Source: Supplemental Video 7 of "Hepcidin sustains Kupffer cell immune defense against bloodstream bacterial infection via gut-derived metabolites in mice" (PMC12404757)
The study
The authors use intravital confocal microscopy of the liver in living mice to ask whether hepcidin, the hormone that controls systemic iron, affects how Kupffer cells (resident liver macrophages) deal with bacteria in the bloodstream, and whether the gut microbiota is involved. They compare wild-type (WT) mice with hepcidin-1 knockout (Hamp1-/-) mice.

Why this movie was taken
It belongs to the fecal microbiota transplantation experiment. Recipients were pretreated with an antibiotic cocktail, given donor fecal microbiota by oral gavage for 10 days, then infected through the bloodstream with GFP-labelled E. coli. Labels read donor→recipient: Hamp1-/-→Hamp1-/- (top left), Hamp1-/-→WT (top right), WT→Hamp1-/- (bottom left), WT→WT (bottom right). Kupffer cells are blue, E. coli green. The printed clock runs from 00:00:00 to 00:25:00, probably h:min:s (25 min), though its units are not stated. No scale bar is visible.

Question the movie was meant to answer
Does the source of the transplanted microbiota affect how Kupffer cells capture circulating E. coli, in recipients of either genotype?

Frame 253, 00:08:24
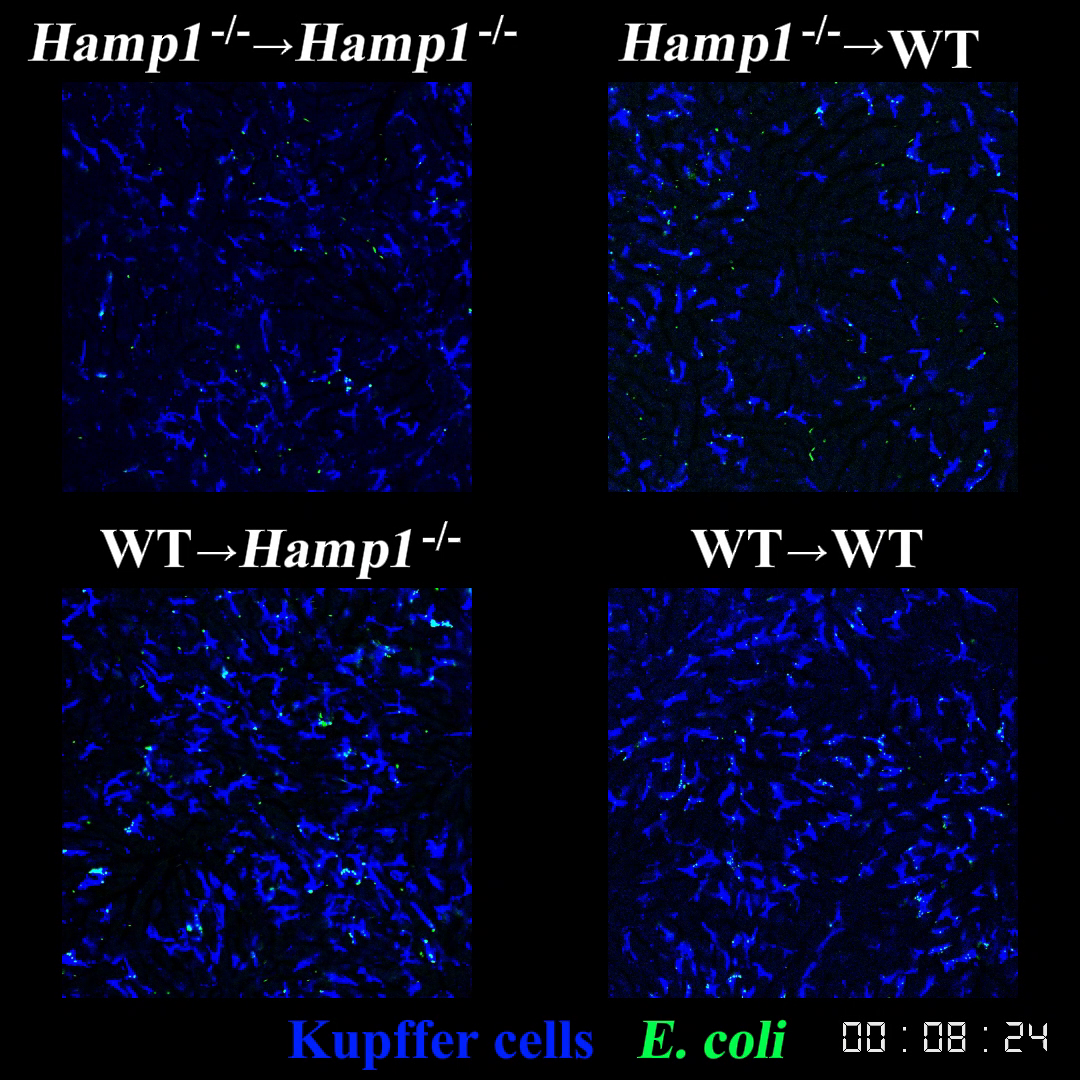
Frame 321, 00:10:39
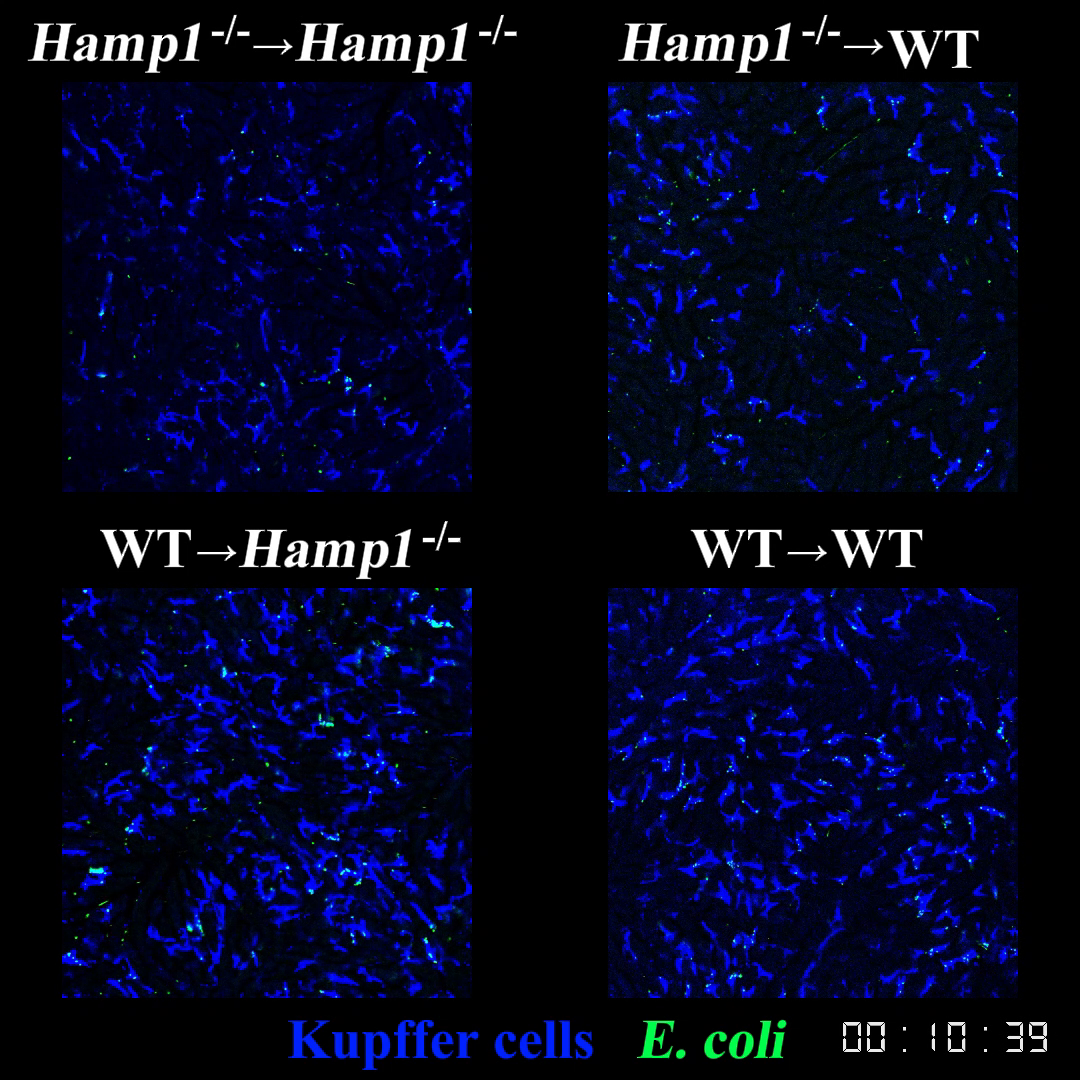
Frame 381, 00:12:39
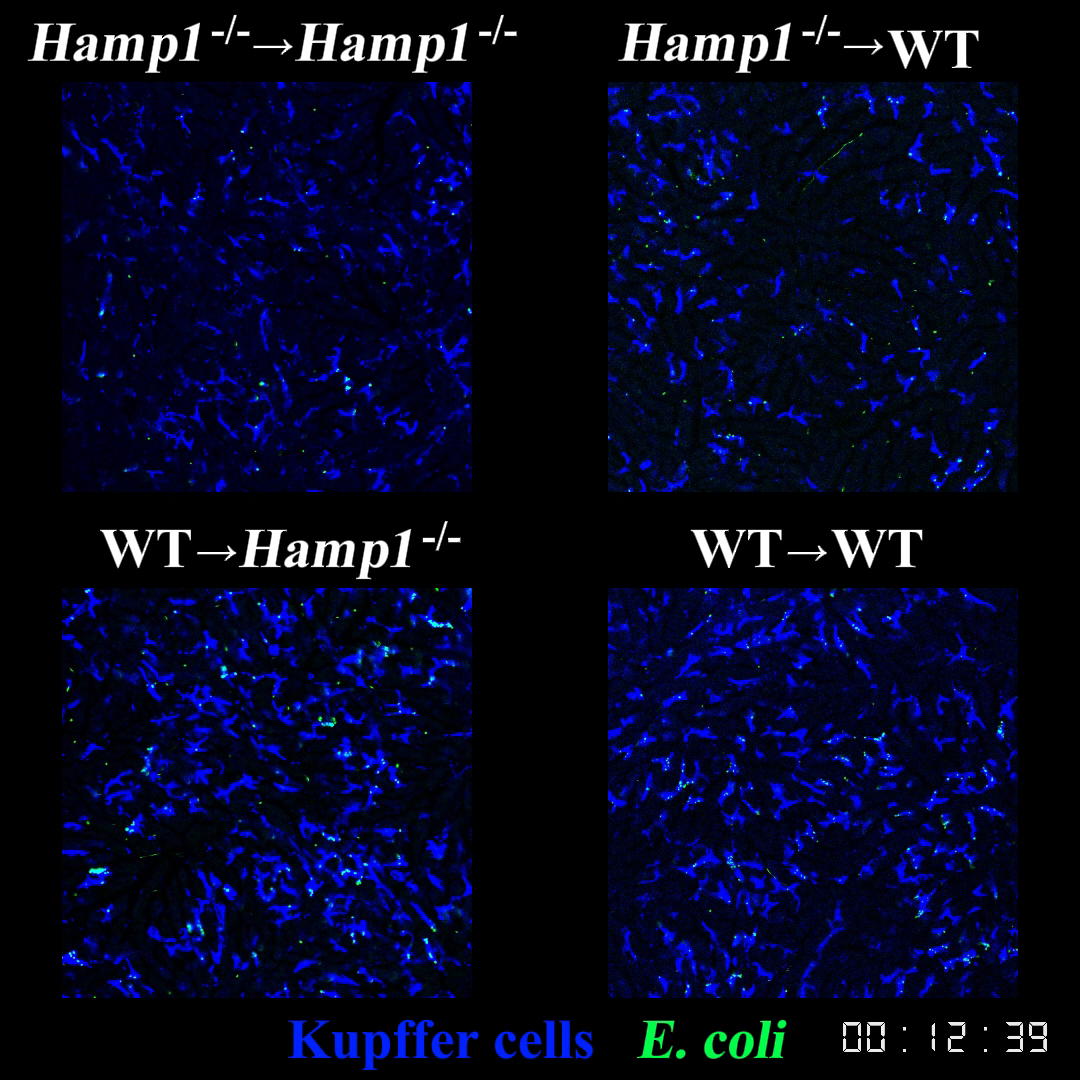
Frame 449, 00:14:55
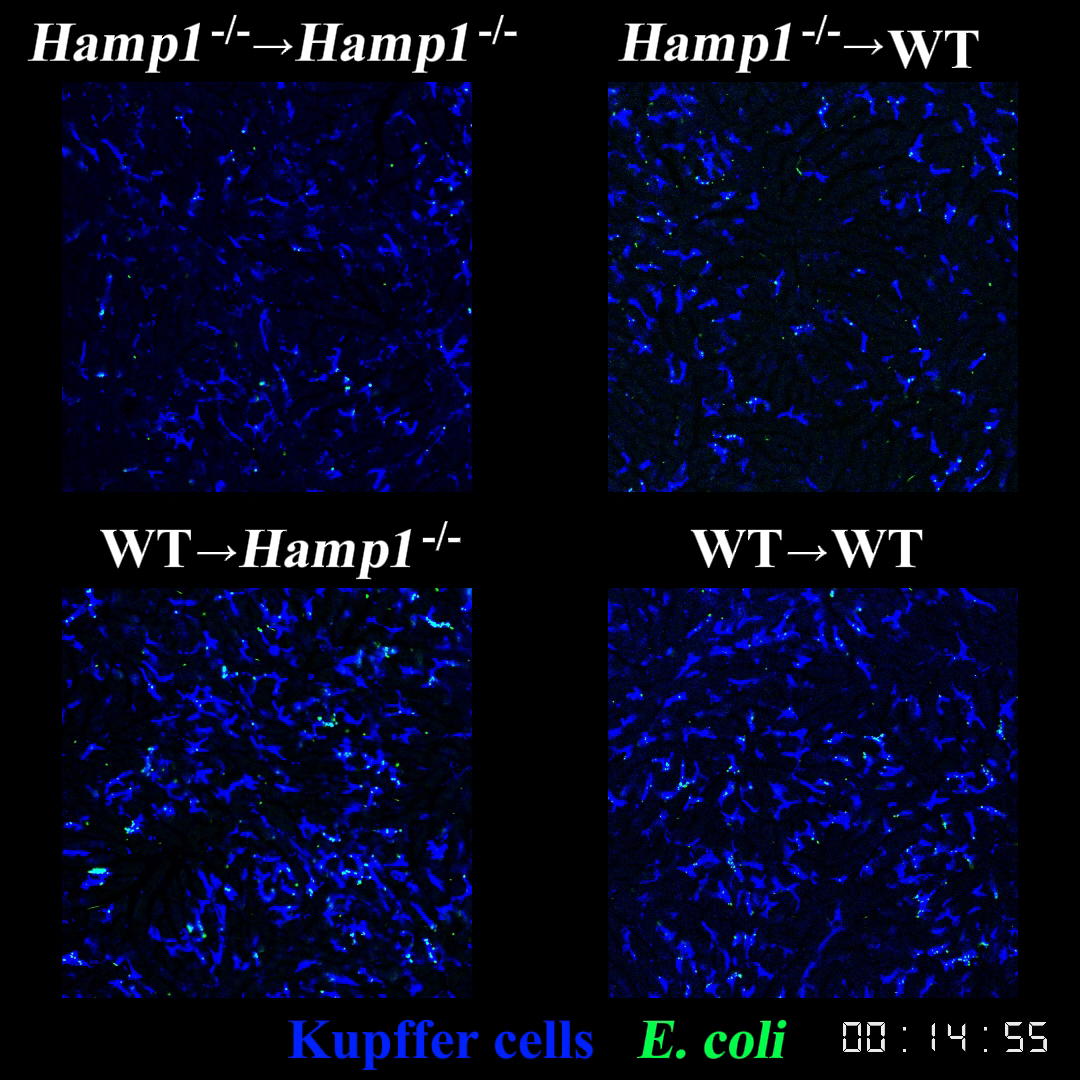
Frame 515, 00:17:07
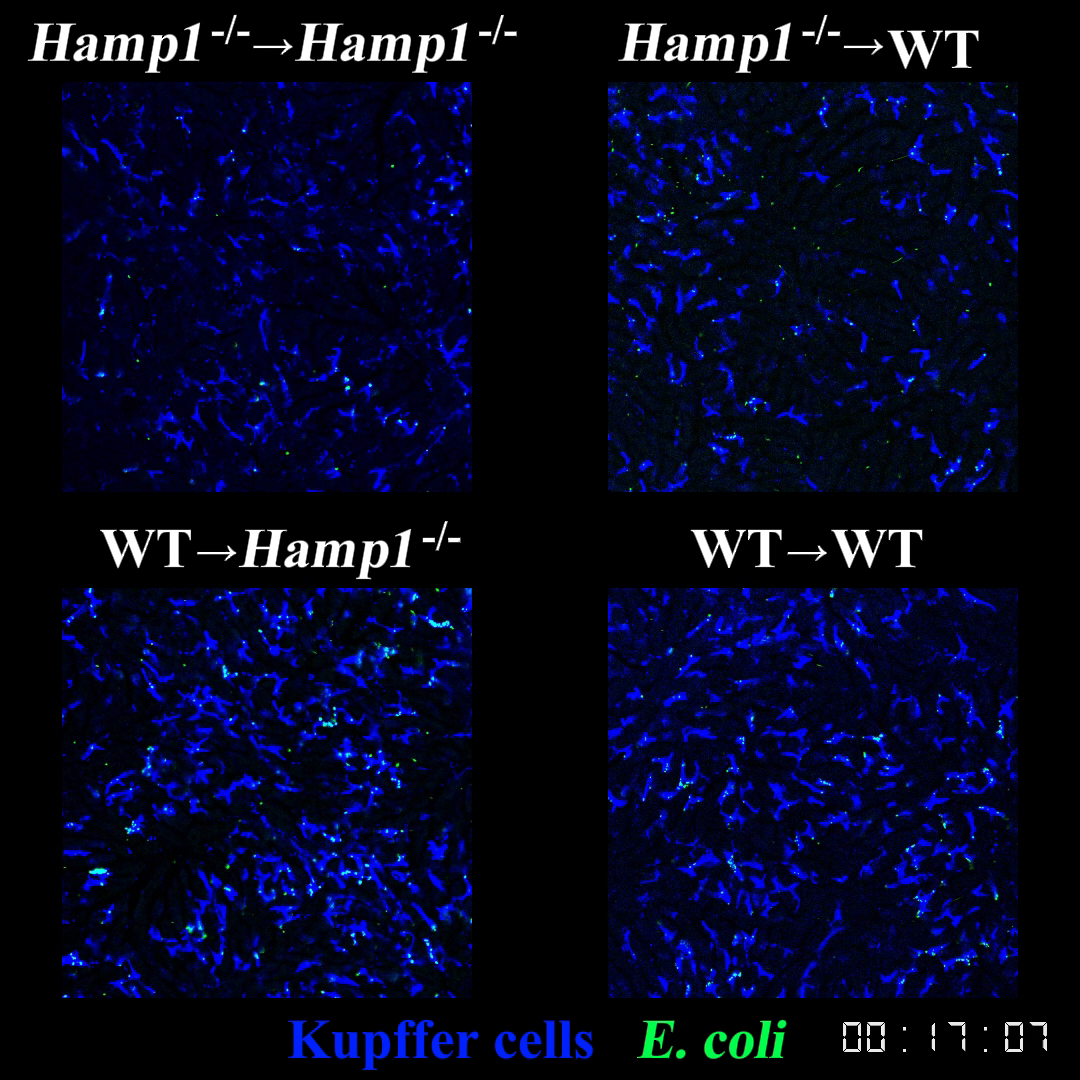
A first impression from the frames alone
Capture speeds up again while the circulating supply falls, and shifts from a few heavily loaded cells to many lightly loaded ones. Seen: early clusters form on a few cells, and gain nearly stalls between about 5 and 8 min. Bound bacteria then rise by about 15-25% per two minutes until about 17 min, mostly as single spots on cells that held few or none. Loose bacteria per scan fall over the same period, by about half between 14:55 and 17:07. Established: with fixed traps and a shrinking supply, capture should slow steadily. Inference: capture per passing bacterium rises with time. Progressive complement coating, activation of initially quiet Kupffer cells, slower sinusoidal flow, or selection for a late-binding bacterial subpopulation could each do this. The background does not predict such a recruitment phase.

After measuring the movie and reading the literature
Bacterial capture stalls, then resumes, as supply falls
In one transplanted mouse, bacteria held by liver macrophages rose quickly, nearly stalled, then rose again while fewer bacteria were passing, so the net gain per passing bacterium went up, for a reason this movie cannot settle.

Two tests the explanation needs are missing. Firm retention was measured in only 1 of 18 panels, and nothing in these files measures opsonisation, flow or focal depth. One test came out against my first account: departures peak at 6-8 min in 3 of 4 unrelated mice in this movie, so a shared video effect may create part of the apparent detachment.

What is seen is solid for one mouse. With fixed Kupffer cells and a shrinking supply, gain should slow steadily. In the WT→Hamp1-/- field, persistent spots rose from 38 to 95 by 2.5 min, crept to 119 by 8.5 min, then climbed to 237 by 17 min; integrated green followed. Loose spots fell from 71 to 49 over the first 8.5 min and to 17 by 17 min. Net gain per passing bacterium therefore rose. The share of green gain taken by the top tenth of cells fell from 86% to 56%, and loaded segments went from 65 to 123 of 252, though new spots favoured empty cells only slightly more than area predicts, 70% against 60%.

Whether binding itself sped up is not settled. A late-biased detector says arrivals doubled; a fixed window says they stayed at 25-45 per 2 min. Arrivals held about 2 min numbered 28 in 4-8 min and 70 in 12-16 min, but 41 in the first bin, so firm capture recovered and did not exceed its start. Per loose off-cell bacterium it did exceed the start, 0.42-0.49 against 0.19.

Of 14 panels in five other movies, one repeats the pattern clearly: untreated Hamp1-/- in Video 6, where arrivals rose from 13-21 to 49 per min as loose spots fell from 52 to 32. The other 13 do not clearly show it. Each panel is one mouse, so nothing follows about genotype or microbiota.

I favour rising firm retention (40%) over blending, focus or tissue drift (30%). About 3% drift in sharpness and some diffuse late events support the rival; compact one-scan arrivals spread over the field speak against it. Transient length shows no slower flow, but weakly. Opsonisation is a plausible cause, since Gram-negative capture leans on C3, and is untested.

Figures 3 and 4 plot endpoints per mouse, not kinetics; supplementary figures were not viewed. Searches found no matching time course, but fast and slow clearance is a recalled class. I score it as a new, modest case. Raw data, replicate mice and C3 depletion would decide.

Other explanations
Video blending, focus or tissue drift, about 30%. For: the shared 6-8 min departure peak; blended frames and irregular scan picks; about 3% change in blue sharpness, peaking near 13 min; blue rises at late events (+3.8 against +0.2 at random cell sites, with spread about 7); several of 12 sampled late events are diffuse. Against: the majority of the 12 look like compact one-scan arrivals on a visible cell, they spread over the field, and spots, green and loose counts agree. 
Slower flow, about 10%: transient length unchanged (medians 4.2-4.5 px), an insensitive test. 
Activation or recruitment of quiet cells, about 10%: loaded cells nearly double, but empty cells receive 70% of new spots against 60±5% expected by area. 
Prolonged bacterial input that then ends, about 5%: fits a slow early fall in supply, not the per-bacterium rise. 
Selection of late binders or other, about 5%: a residual pool should bind less well.

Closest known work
PMC13722319 (opened, passages only) is the nearest paper opened: a review of Kupffer capture under flow stating that Gram-negative capture depends more on C3 opsonisation. Same cell and process; left as new is the stall and resumed net gain with falling supply in single mice. Not opened, abstract openings only: PMC12705745 (C-reactive protein in hepatic capture), PMC6783440 (C3 and CRIg in capture of yeast), PMC9342791 (capsule type and Kupffer capture of Klebsiella); none mentions a two-phase time course there. Fast and slow 'dual-track' clearance is recalled from memory; a search did not return it, and it may be closer. PMC12404757 (source, read in part): endpoints only.

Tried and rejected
A detector requiring persistence to the end of the movie showed late arrivals rising relative to loose spots in nearly all panels; it favours late events and its counts are not used for repeats. A fixed window removed the late acceleration in gross arrivals. My first account, that a wave of detachment causes the stall, is withdrawn as a firm claim because 3 of 4 panels share the departure peak. Pairing arrivals with nearby departures, to separate local movement, returned nothing and was not rerun. Transient brightness was 45 falling to 36-43, so dimming is small but not absent. Clock: frame 301 reads 00:19:00 in this and all four other movies where frame 301 was shown with the same overlay, and in Video 8 too, so it is a shared overlay and absolute minutes are uncertain; order is not. Late firm counts also fall below the first bin, against any claim of a capture rate beyond the initial one.

